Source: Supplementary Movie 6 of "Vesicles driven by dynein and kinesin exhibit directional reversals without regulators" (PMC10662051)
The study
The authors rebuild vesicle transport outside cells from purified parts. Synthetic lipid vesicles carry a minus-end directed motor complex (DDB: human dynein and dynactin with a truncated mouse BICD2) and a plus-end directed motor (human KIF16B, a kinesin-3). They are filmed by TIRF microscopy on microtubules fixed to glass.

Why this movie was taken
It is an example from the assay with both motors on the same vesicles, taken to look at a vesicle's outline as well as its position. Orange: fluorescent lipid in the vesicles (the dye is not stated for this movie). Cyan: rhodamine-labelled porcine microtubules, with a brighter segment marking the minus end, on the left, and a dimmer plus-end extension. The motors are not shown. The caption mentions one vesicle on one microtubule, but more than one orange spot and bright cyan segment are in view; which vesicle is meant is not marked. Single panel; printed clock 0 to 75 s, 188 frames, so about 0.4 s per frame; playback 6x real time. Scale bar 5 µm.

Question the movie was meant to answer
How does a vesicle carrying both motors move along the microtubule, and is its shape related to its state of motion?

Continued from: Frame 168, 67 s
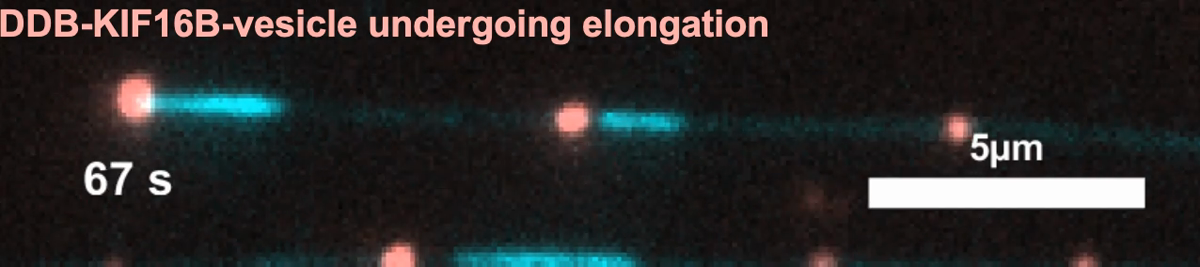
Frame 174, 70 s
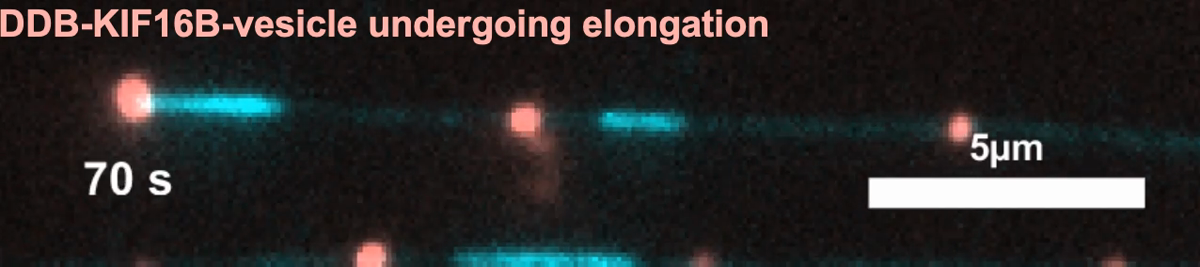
DDB carries the middle vesicle farther along the neighbouring extension, but in a burst, a creep and another burst. It covers about 0.85 µm in 2.4 s: the first step is at roughly 0.6 µm/s, then it slows to 0.15–0.2 µm/s for about 1.2 s, and the last step is at roughly 0.7 µm/s. KIF16B probably re-gripped and let go, though uneven dynein stepping or a patchy track is possible. The vesicle stays round throughout, length matching width within a few per cent even in the creep. The shape therefore gives no sign of an opposing pull here; any such pull was too weak or too brief to stretch the membrane.

The faint tail beside it at 70 s reaches more than 1 µm away from the track, so it is probably a passing vesicle blurred by diffusion, not motor-drawn membrane.

The far newcomer stays stalled yet round, so a stall alone does not imply stretching. On the lower microtubule, the minus-end runner covers about 2 µm, then stalls; the plus-end runner also slows. The larger vesicle there holds still for about 2 s, then jumps 0.4 µm toward the minus end.

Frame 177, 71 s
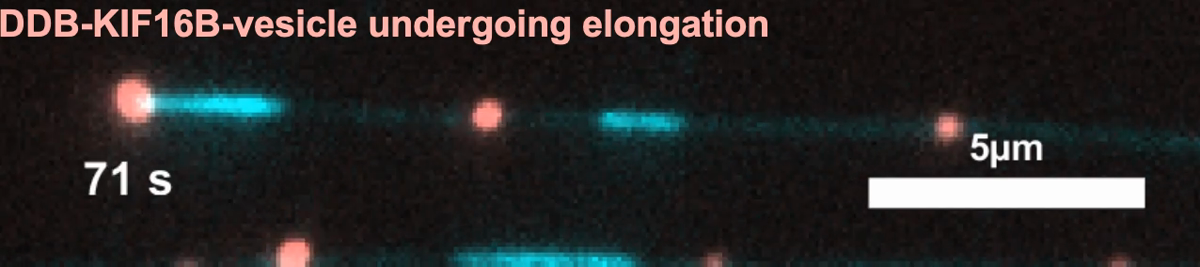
DDB keeps the middle vesicle running toward the minus end of the neighbouring extension, with little sign of opposition now. It covers about 0.7 µm in 1.2 s, first at roughly 0.4 µm/s and then at a steady 0.6 µm/s, and it stays round. This smoother run fits few engaged KIF16B, and the round outline is what one-sided pulling predicts. The faint sideways tail has gone within 0.4 s without the vesicle visibly growing or moving abruptly, which supports a passing vesicle.

On the lower track, the larger vesicle runs about 1.4 µm toward the minus end in 0.8 s, then stops. Its first step, above 2 µm/s, is fast for DDB, so diffusion or slack released after the pause may add to it. Its wider outline then is probably motion blur. A dim vesicle farther along travels the opposite way at about 0.65 µm/s, probably KIF16B-driven.

The stalled far vesicle edges about 0.2 µm toward the minus end, mostly in the last step, too little to call a new run.

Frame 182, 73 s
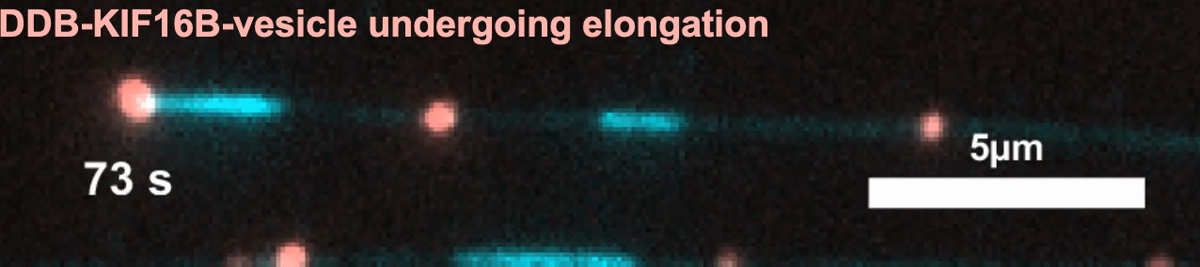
DDB carries the middle vesicle farther toward the minus end of the neighbouring extension, but the freedom of its last run does not hold. It covers about 0.85 µm in 2 s, peaking near 0.8 µm/s and then falling to 0.2–0.3 µm/s. A few KIF16B motors have probably re-gripped, though uneven dynein stepping or a rough track could also slow it. The membrane stays essentially round. Earlier it lengthened visibly within about a second of slowing on the bright segment, so lack of time alone is a weak explanation; the opposing force is probably small.

The far vesicle turns its small shift into a continuing creep, about 0.3 µm toward the minus end at 0.14 µm/s and still round, so DDB leads against drag.

On the lower track, the larger vesicle stays stalled while a dim one approaches from its minus-end side at about 0.45 µm/s, probably driven by KIF16B, closing to about 1 µm. Two others also move toward the plus end, the farthest slowing as it goes.

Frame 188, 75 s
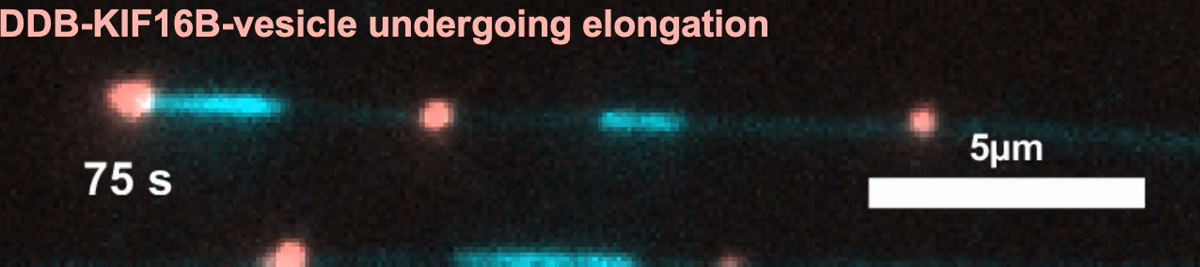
DDB and KIF16B seem to hold the middle vesicle near balance again: its minus-end run ends in an almost complete stall, with less than 0.1 µm of net movement in 2.4 s. The membrane stays round, so this stall alone has not stretched it; too few engaged motors or too little time could explain that. Across the movie, clear elongation appeared only during slow phases and was lost around recoil or faster runs, consistent with opposing motors stretching the membrane.

The far vesicle pauses for about 1.2 s, then DDB moves it 0.2 µm toward the minus end, still round.

The pair at the neighbouring minus tip swings from across the track to along it, which favours two tethered vesicles pivoting over motor-driven stretching. On the lower track, the dim vesicle reaches the larger stalled one within about 1 s and stops against it. The larger one barely shifts, so any push from KIF16B on the dim vesicle is too weak to move it.

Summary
Each vesicle is a fluid membrane on which DDB pulls toward the minus end and KIF16B toward the plus end; motion depends on which team grips and how hard. The middle vesicle was already stretched along the track at the start. It crept toward the minus end (0–4 s), paused and lengthened to about 1.4 times its width (by 7 s), then snapped round and reversed in a fast plus-end run (8–9 s) that faded to a near-stall by 14 s. It lengthened again, to about 1.25 times its width by 17 s and nearly 1.5 times at 20–26 s. Its plus-end edge drew back at 26–27.7 s, followed by a short minus-end shift; it re-stretched (to about 1.3 times by 32–37 s) and relaxed by 41 s. It stretched once more while creeping minus-ward (46–59 s). It recoiled and jumped at about 60 s, reached its minus tip by 65 s, and crossed, probably onto the neighbouring extension, before stalling nearly round at 73–75 s. Other vesicles ran in either direction, mostly round. A small one ran at about 1.3 µm/s past the stalled vesicle to the neighbouring minus tip, where arrivals collected.

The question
The vesicle moves in both directions, switching between stalls, creeps of about 0.05–0.2 µm/s and runs of up to about 0.9 µm/s, with one step near 1.3 µm/s. Its shape is clearly related to motion: below 0.05 µm/s it is typically about 1.3 times longer than wide, and above 0.4 µm/s it is round. Elongation marked the slow phases at 0–1.6, 6–7, 16–26, 29–38 and 51–59 s and was lost around recoils or runs (8, 28, 60 s). The relation is not one-to-one: it crept round at 10–14 and 42–46 s and stalled nearly round at 73–75 s. Opposing motors stretching the membrane fits best. However, the motors are unseen, the length changes approach the diffraction limit, and this is one vesicle. A pause is not proof of balanced pulling either: DDB has a static 'stuck' state of its own, also when paired with kinesin (PMC9545524), and could serve as a passive anchor.

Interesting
First, recoil comes before travel. At 26–28 s and 59–60 s the plus-end edge drew in before the vesicle moved toward the minus end, and at 38 s it snapped in with hardly any travel; before the plus-end run at 8 s the minus-end edge caught up instead. The losing team's edge seems to let go first. Confidence is moderate, as shifts are 0.1–0.5 µm. Faster imaging with both motors labelled could test it.

Second, the stretching edge differed: the plus-end edge advanced by 21 s, the minus-end edge at 29–33 s and around 51 s. Motors may sort to opposite ends of the membrane. Confidence is low to moderate, as these shifts are about 0.1–0.2 µm; super-resolved imaging with labelled motors, and varied lipid fluidity, could decide.

Third, two vesicles passed beyond one microtubule's minus tip onto the next, while others stayed at the neighbouring tip. Several DDBs may bridge gaps and hold cargo at ends. The crossings seem likely, tethering plausible; vary DDB density and gap width, and use two lipid dyes to test for fusion there.

